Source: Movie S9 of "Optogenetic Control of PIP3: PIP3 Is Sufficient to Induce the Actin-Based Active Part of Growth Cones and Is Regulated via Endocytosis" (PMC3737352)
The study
The authors built a blue-light-driven PI3K photoswitch that recruits PI3K to the plasma membrane to make PIP3 at chosen places. They use it in cultured mouse hippocampal neurons to study what local PIP3 does.

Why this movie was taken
It is part of the experiments on PIP3 and endocytosis. It shows a growth cone of a stage 2 neuron (several short neurites, no axon yet) expressing mCh-Rab5a and the photoswitch (mVenus-PHR-iSH-2A-CIBNcaax). Only mCh-Rab5a is shown, in greyscale; Rab5a marks early endosomes, where it is expected to be much brighter than on plasma membrane. Single panel, confocal, one image every 10 s. The printed clock runs from -05:00 to 20:00 (min:s). From 0 min the red circled area is photoactivated with a 405-nm laser (10% power, 0.1 Hz); the "405nm" label refers to this light. No scale bar is visible in the frames seen.

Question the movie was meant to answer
Does the mCh-Rab5a signal in the growth cone and neurite change during local photoactivation, and if so, when and where?

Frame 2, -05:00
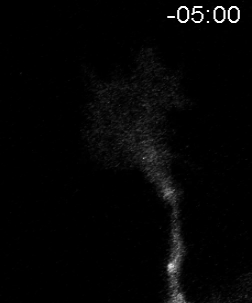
A hippocampal neuron at stage 2 extends several equivalent neurites, each tipped by a growth cone that spreads over the substrate and constantly trades membrane with its interior. Rab5a, a small GTPase, cycles between a GDP-bound cytosolic pool and a GTP-bound form on early endosomes, where it recruits effectors that tether and fuse incoming vesicles. Rab5 and phosphoinositides are linked in other cells: PI3Ks can bind Rab5, and PIP3 can influence endocytic uptake. The photoswitch will bring the PI3K-binding iSH fragment, with endogenous PI3K, to CIBN at the plasma membrane, so the experiment asks whether locally made PIP3 shifts Rab5a onto, or off, endosomes.

Before light, the growth cone is broad and spread, with pointed projections at its front, and its mCh-Rab5a is dim and diffuse, without clear endosomal spots. This is probably cytosolic protein in a thin lamella, perhaps with some on plasma membrane. The signal rises through the wrist into the neurite, at least partly because these regions are thicker. One compact bright spot in the shaft is probably an early endosome or a cluster of them, and a less distinct patch sits at the wrist. Early endosomes therefore seem sparse distally, giving a low baseline against which change can be judged.

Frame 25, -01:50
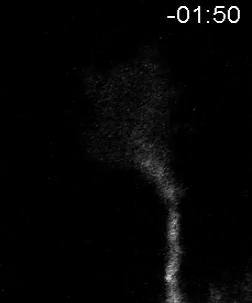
Before any light, the neuron keeps its early endosomes in the shaft rather than in the growth cone, and they move without net delivery to the tip. The bright Rab5a spot shifts a short way toward the growth cone by -04:00, is back toward the cell body by -03:30, then hovers and ends slightly nearer the cell body and less distinct. Such back-and-forth movement is known for endosomes engaged by both kinesin and dynein on microtubules, and is probably what occurs here, although small shifts of the neurite itself contribute. Its fading could mean that it left the focal plane or that a cluster dispersed.

The shaft just behind the wrist becomes somewhat brighter and the wrist patch blurs, probably through redistribution of cytoplasm or small unresolved endosomes. The growth cone remodels its edge, with projections extending and withdrawing, but stays broad and gains no Rab5a spots. Membrane ruffling alone therefore does not gather Rab5a there, and modest shaft fluctuations belong to the baseline.

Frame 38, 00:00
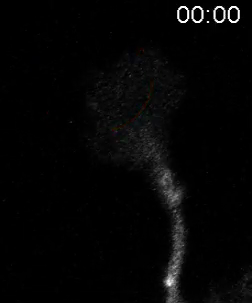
The neuron reaches the start of photoactivation with its Rab5a compartments still active behind the growth cone and the lamella still free of endosomal spots. The shaft spot is compact and bright again from -01:40 and shuttles toward the cone and back twice, farthest forward near -01:00 and -00:20, by little more than one shaft width. Bending of the neurite contributes to the shift. Its earlier fading was therefore temporary, which favours loss of focus or loosening of a cluster over lasting dispersal.

At the wrist, Rab5a gathers into a patch that is most focal at -00:40 to -00:20, while the shaft just behind it thins. By 00:00 the patch has broadened into a swelling, but total wrist Rab5a has stayed within about 10% of its pre-light average. This is therefore mostly a rearrangement, probably a moving bolus of cytoplasm and small endosomes, though clustering of vesicles alone could contribute. It arose before light, so a modest change in wrist shape cannot later be credited to PIP3.

The growth cone reshapes its edge but stays broad and dim. The partly drawn light boundary crosses it ahead of the wrist, leaving wrist and shaft outside. This frame is time zero, with no response to judge yet.

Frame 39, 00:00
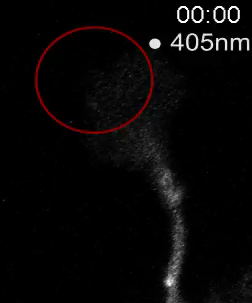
This is the same moment of the neuron shown a second time, now with the light marked on, so the unchanged mCh-Rab5a in lamella, wrist swelling and shaft spot says nothing about a response. What is new is the complete circle, which shows which membrane is targeted. It takes in much of the front and one side of the growth cone, plus empty substrate beyond. The opposite flank, the rear of the cone, the wrist and the shaft lie outside.

In other cells, light-activated PHR binds CIBN within seconds, so PI3K recruitment should begin quickly, though neither it nor PIP3 is visible here. The unlit flank is only a partial control, because activated PHR can diffuse through cytosol and PIP3 along the membrane before being removed. If PIP3 promotes local endocytosis, new Rab5a spots would probably appear in the dim lit lamella; a later change in the shaft would instead suggest altered transport or a spreading signal.

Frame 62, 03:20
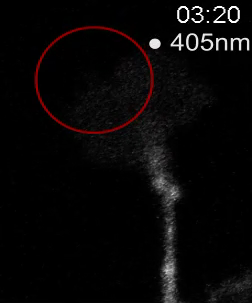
In its first minutes of illumination, the neuron shows no clear Rab5a response in the targeted membrane: the lit lamella remains dim and diffuse, without endosomal spots. If PIP3 is rising there, it has not yet built detectable early endosomes. Small vesicles, or PIP3 spreading before it is removed, could escape notice.

The growth cone remodels more strongly outside the light than inside it. Its lit front spreads until about 02:10, only just beyond its largest pre-light extent, then notches and partly withdraws by 03:20. The unlit flank meanwhile nearly doubles its area by 02:30, more than it varied before light. This probably reflects actin-driven protrusion. Its place in unlit membrane does not point to a strictly local effect of light, although activated switch or PIP3 could have spread there.

Behind the cone, Rab5a at the wrist resolves into two neighbouring patches by 01:10, one in a sideways bulge, and these persist but soften. Wrist Rab5a as a whole is only about 20% above its pre-light average. The shaft thins behind the patches and straightens, perhaps under tension from the cone. The shaft spot shows as two spots at 00:40, which favours a cluster of endosomes. The brighter material moves toward the cone until 01:40, drops back by about 02:00, then becomes broader and dimmer. Its bidirectional movement thus continues, with no delivery into the lamella.

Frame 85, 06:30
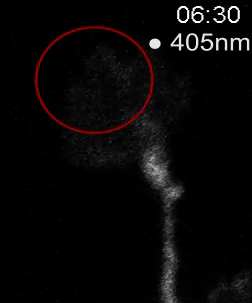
The growth cone enlarges, most persistently into the light, while Rab5a accumulates behind the lit membrane rather than in it. The lit front refills its notch, and from about 04:00 its lamella covers roughly one and a half times its average pre-light area, beyond the pre-light range. It stays dim and without clear endosomal spots. The unlit flank withdraws by about 04:20 and only partly re-extends from 05:50, while the unlit rear lamella spreads to about twice its pre-light area near 05:00. PIP3 can promote Rac-driven actin protrusion in other cells, so the lit spread fits a response to light, but growth of the rear shows that protrusion is not confined to lit membrane.

Along the rear margin, a ragged projection at 04:50 gives way to a brighter rim at 05:20 to 05:50, which then fades. This is probably a ruffle or fold thickening the lamella, since endosomes would look punctate.

A compact Rab5a spot appears in the shaft just behind the sideways bulge at 04:10, as the bulge dims, and by 04:30 the bulge holds Rab5a again. Endosomes probably slip a short way out of the wrist and back. The wrist widens from 05:20, and by 06:30 Rab5a forms a brighter, elongated patch ahead of the bulge. Total wrist signal begins to climb about 06:00. Cytoplasm and endosomes probably gather there, perhaps drawn from the dimming shaft, whose spot reappears until about 05:20 and then becomes indistinct. With no unlit comparison, a PIP3 effect stays unproven.

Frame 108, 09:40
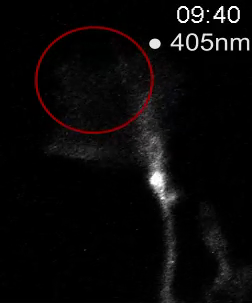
The neuron now concentrates Rab5a at the wrist, the strongest accumulation so far, but still outside the lit membrane. Wrist signal climbs steadily and reaches about twice its pre-light level by 09:40. The elongated patch becomes focal by 07:30, stays nearly in place, and brightens sharply by 09:10 to 09:40 while the wrist around it narrows and the sideways bulge shrinks. Meanwhile the shaft loses nearly half its Rab5a signal at almost unchanged width, so it is depleted rather than merely thinner. Rab5a carriers or cytoplasm probably move forward from the shaft into the wrist, although a shift in focus could add to the dimming. Thickness alone explains such a compact focus poorly. Early endosomes probably cluster or fuse there, or recruit more Rab5a. Endosomes arriving from the lit membrane are possible, but no spots are seen travelling from it.

Ahead of the focus, diffuse Rab5a extends as a band from 07:00, which runs just inside the light boundary until about 09:30. The unlit flank largely withdraws as this happens, so cytoplasm is probably engorging a narrowing core of the cone, or the lamella is folding along that line. The rest of the lit lamella stays enlarged, dim and without clear spots, its edge still shifting. The unlit rear margin again forms a brighter ridge from 09:10, probably a fold. Timing fits a delayed light response, but without an unlit control the cause remains uncertain.

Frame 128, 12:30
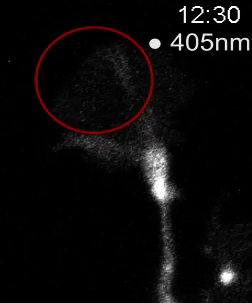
The neuron builds up a larger Rab5a-rich domain at the wrist while the lit lamella stays dim and without endosomal spots. The focus elongates and shifts toward the cell body, beside the sideways bulge, by 10:40, then recoils part-way toward the cone by 11:10 to 11:30. Diffuse Rab5a ahead of it draws back from the light boundary, and by 12:00 to 12:30 it forms a broad, bright wrist merging with the focus. This probably combines clustered endosomes with cytoplasm pooling in a thickening wrist. Neurite tension, dynein or movement of the cone's core could each shift the focus.

The shaft refills from its low near 10:00 while the wrist keeps gaining. Rab5a is therefore no longer just being redistributed within view, and more is probably arriving from nearer the cell body. Traffic also runs the other way: from about 11:00 small Rab5a spots appear in the shaft just behind the wrist and step toward the cell body, most clearly between 12:00 and 12:30. These are probably early endosomes carried retrogradely, perhaps by dynein.

The lit front loses its outer corner by 11:30, while the unlit flank re-extends, yet the lit lamella still covers about one and a half times its pre-light area. A faint ridge inside the circle at 12:30 is probably a ruffle.

A neighbouring unlit process thins from 10:00 and gathers Rab5a into a compact focus at its base by 10:40, which persists as a dim lamella appears around it. Focal accumulation is therefore not confined to the targeted cone, which weakens a strictly local PIP3 explanation, though spreading activation remains possible.

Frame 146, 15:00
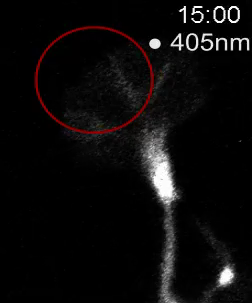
The neuron goes on concentrating Rab5a at the unlit wrist, now at least three times its pre-light level. The focus keeps its rear edge nearly fixed beside the sideways bulge but lengthens forward, mostly from 14:10, until it forms a large elongated domain by 15:00. This fits continued endosome clustering or Rab5a recruitment in a cytoplasm-filled wrist. Saturation now hides how much Rab5a is still being added and whether separate endosomes remain.

The ridge inside the light lengthens into a straight band joining the wrist by 13:40, softens near 14:10, and is still distinct at 15:00. The 12:30 reading as a simple ruffle is therefore less secure: it may be cytoplasm advancing along a microtubule-rich core, although a fold remains possible. A second faint line lies in the unlit flank at 15:00, so such structures are not specific to light. The lit lamella still lacks clear endosomal spots.

A shaft spot pauses until 13:00, drops farther toward the cell body at 13:10 and is lost by 13:30. With the spots that left the wrist region in the previous minutes, this is outward traffic, probably retrograde, with no discrete spot seen entering the wrist. Diffuse shaft Rab5a nevertheless returns to about its pre-light level by 15:00.

The neighbouring process keeps its focus while its lamella repeatedly collapses and respreads, ending as a narrow projection. A thin neck running from the focus toward the base of the imaged neurite becomes visible at 13:40 and again by 15:00, so this process probably belongs to the same neuron.

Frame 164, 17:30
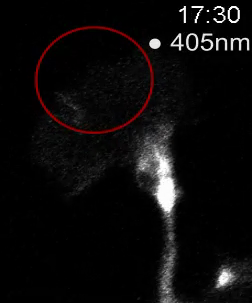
The neuron keeps its main Rab5a store at the unlit wrist and a large round space appears beside it, while the growth cone shifts its spread rearward. The straight band in the lit front is gone by 15:30, and the ridge in the unlit flank swings back against the wrist by about 15:50, so both were probably mobile folds. Another short ridge lies just inside the light boundary near 16:00 to 16:30. The unlit rear lamella then grows to about three times its pre-light area by 17:00, while the lit part shrinks, though it still exceeds its pre-light area.

A ridge near the edge of the circle at 15:30 sweeps through the rear lamella and meets the wrist by 16:20 to 16:30. Dark gaps appear where it meets the wrist, and from 16:50 to 17:00 one of them is a round space about as wide as the shaft, with a Rab5a-rich rim. By 17:30 it lies within a side lobe of the wrist. A ruffle folding onto the wrist could have enclosed fluid to form a macropinosome. In macrophages, most macropinosomes form when PI3K-rich ruffles collide (PMC8355319). A gap between folds of lamella is still possible.

From 16:40 the elongated wrist domain resolves into a compact focus, now slightly nearer the cell body, and a narrower streak ahead. The lit lamella gains only a short ridge, without clear endosomal spots. The neighbouring process's focus shrinks slightly around 16:30 to 17:00 and then recovers, as its projection withdraws and a new lamella spreads. Its total Rab5a hardly changes, so this shows reshaping rather than loss.

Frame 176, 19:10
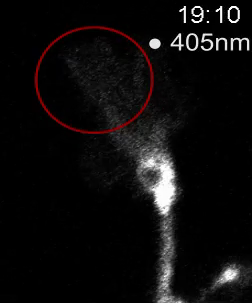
The growth cone gathers its spread into the lit region while Rab5a stays concentrated at the unlit wrist. The rear lamella retracts quickly from 17:40 and is mostly gone by 18:50, as the lit lamella reaches nearly twice its pre-light area at 18:30. Meanwhile the short ridge lengthens into a straight band toward the wrist and comes to border the remaining lamella, which reaches farther forward. The band is therefore probably a fold or thickened margin along which the lamella collapses, rather than endosomes arriving. By 19:10 it broadens into a slightly brighter lit lamella, still without clear endosomal spots, and faint membrane lies behind it again.

The dark space in the side lobe persists and becomes fully ringed with Rab5a, even as the rear lamella withdraws. This favours a large vacuole, possibly a macropinosome, over a gap between folds. Its thick rim could be Rab5a on the vacuole membrane or cytoplasm squeezed around it. The rim, streak and focus merge by 19:10.

The shaft bends near 18:30, then straightens, and its diffuse Rab5a rises above its pre-light level without forming a stable spot. Wrist and shaft now gain together, so the wrist is not filling by draining the visible shaft. More Rab5a is probably entering from nearer the cell body, or the neurite is thickening. The neighbouring process keeps its focus.

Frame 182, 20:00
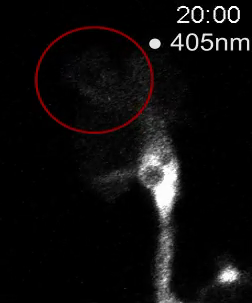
The neuron ends the movie with Rab5a still concentrated at the unlit wrist, around a persistent vacuole-like space. That space stays round while the cone ahead of it narrows, and it is more evenly ringed by 20:00, which strengthens the case for a large vacuole, perhaps a macropinosome. A thin rim would suit Rab5a on its membrane, but displaced cytoplasm could look similar. A smaller dark space appears beside it at 19:50 to 20:00, possibly a second vacuole.

The straight margin crossing the lit lamella dissolves by 19:40. Meanwhile the unlit rear lamella respreads, and a ridge there, first seen at 19:20, becomes a streak reaching the wrist by 20:00, probably another fold. The balance between lit and unlit parts thus keeps changing, but the lit lamella still covers about one and a half times its pre-light area.

The lit lamella never gained clear endosomal spots over 20 min. Rab5a instead rose at the wrist, from about 06:00, to more than four times its pre-light signal. The shaft lost nearly half its Rab5a by 09:00 to 10:00 and now ends about 1.4 times above its pre-light level. Total Rab5a in view more than doubled, so protein or carriers probably came from nearer the cell body, though brighter, thicker parts moving into focus could contribute. With a similar focus in the neighbouring process and no unlit control, this movie alone cannot establish PIP3 as the cause.

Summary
Rab5a cycles between cytosol and early endosomes, where it promotes vesicle capture and fusion. The photoswitch should bring PI3K to lit plasma membrane to make PIP3, though neither is visible here. Before light, the hippocampal growth cone remodels continually but stays dim, while a probable endosome cluster shuttles in the shaft and a Rab5a-rich swelling forms at the wrist by 00:00 with little change in total wrist signal. After light, the cone enlarges: from about 04:00 its lit lamella covers about one and a half times its pre-light area, and stays larger than before to 20:00 while its balance with unlit parts shifts. It gains no clear endosomal spots. Wrist Rab5a climbs from about 06:00, doubles by 09:40 and exceeds four times its pre-light level by 20:00, probably combining clustered endosomes with pooled cytoplasm. The shaft loses nearly half its Rab5a by 09:00 to 10:00, then refills and ends above its starting level. From about 11:00 small spots move from just behind the wrist toward the cell body. A neighbouring process forms a similar focus by 10:40. From about 17:00 a round, Rab5a-ringed space, probably a vacuole, lies beside the wrist where a ridge of unlit rear lamella had folded onto it; it persists to 20:00.

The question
Partly answered. Rab5a does change during photoactivation: it rises at the growth-cone wrist, just behind the lit membrane, from about 06:00 to the end. Compare 00:00 with 09:40, 15:00 and 20:00. The lit lamella spreads but stays dim. The shaft first dims and later brightens diffusely, with no lasting spot. Discrete spots are seen leaving the wrist region, not entering it. When and where are therefore clear, but cause is not: a neighbouring process also gained a focus, and there is no unlit or photoswitch-free control. Two recordings from the same study with a PIP3 reporter (Movies S4 and S5) support a delayed, local light response: reporter and bright endosome-like bodies build up over several minutes at the base of the lit cone, while unlit neighbours show no matching lasting rise. One unlit neurite in S4 also had a bright wrist before light, so wrist accumulation can be spontaneous. Saturation and wrist thickening prevent measuring how much Rab5a joined endosomes.

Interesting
1. A Rab5a-ringed space forms at the wrist (17:00 to 20:00), after a ridge of rear lamella sweeps onto it. It could be a macropinosome, since PIP3 is needed for efficient macropinocytosis in Dictyostelium (PMC6304742), or another swollen endosome. I am moderately confident that it is a vacuole, less so of its origin. Add fluid-phase dextran and a membrane marker, and take z-stacks.

2. The neighbouring process gathers its own focus by 10:40. This could reflect spreading photoswitch activity, a cell-wide response to light, or spontaneous clustering. A thin neck toward the base of the imaged neurite, first seen at 13:40, makes it probable that both belong to one neuron. The focus is clear, its cause unknown. Image a PIP3 sensor in both processes, with a PI3K-binding-deficient switch as control.

3. Rab5a accumulates behind the lit membrane rather than in it, and the shaft dims before it refills. Small vesicles may form in the lamella and be carried back to fuse at the wrist, carriers may arrive from the cell body, or cytoplasm may simply pool there; I favour a mixture, with low confidence. Co-image a cytosolic volume marker and a surface-labelled cargo, then inhibit dynamin or dynein.

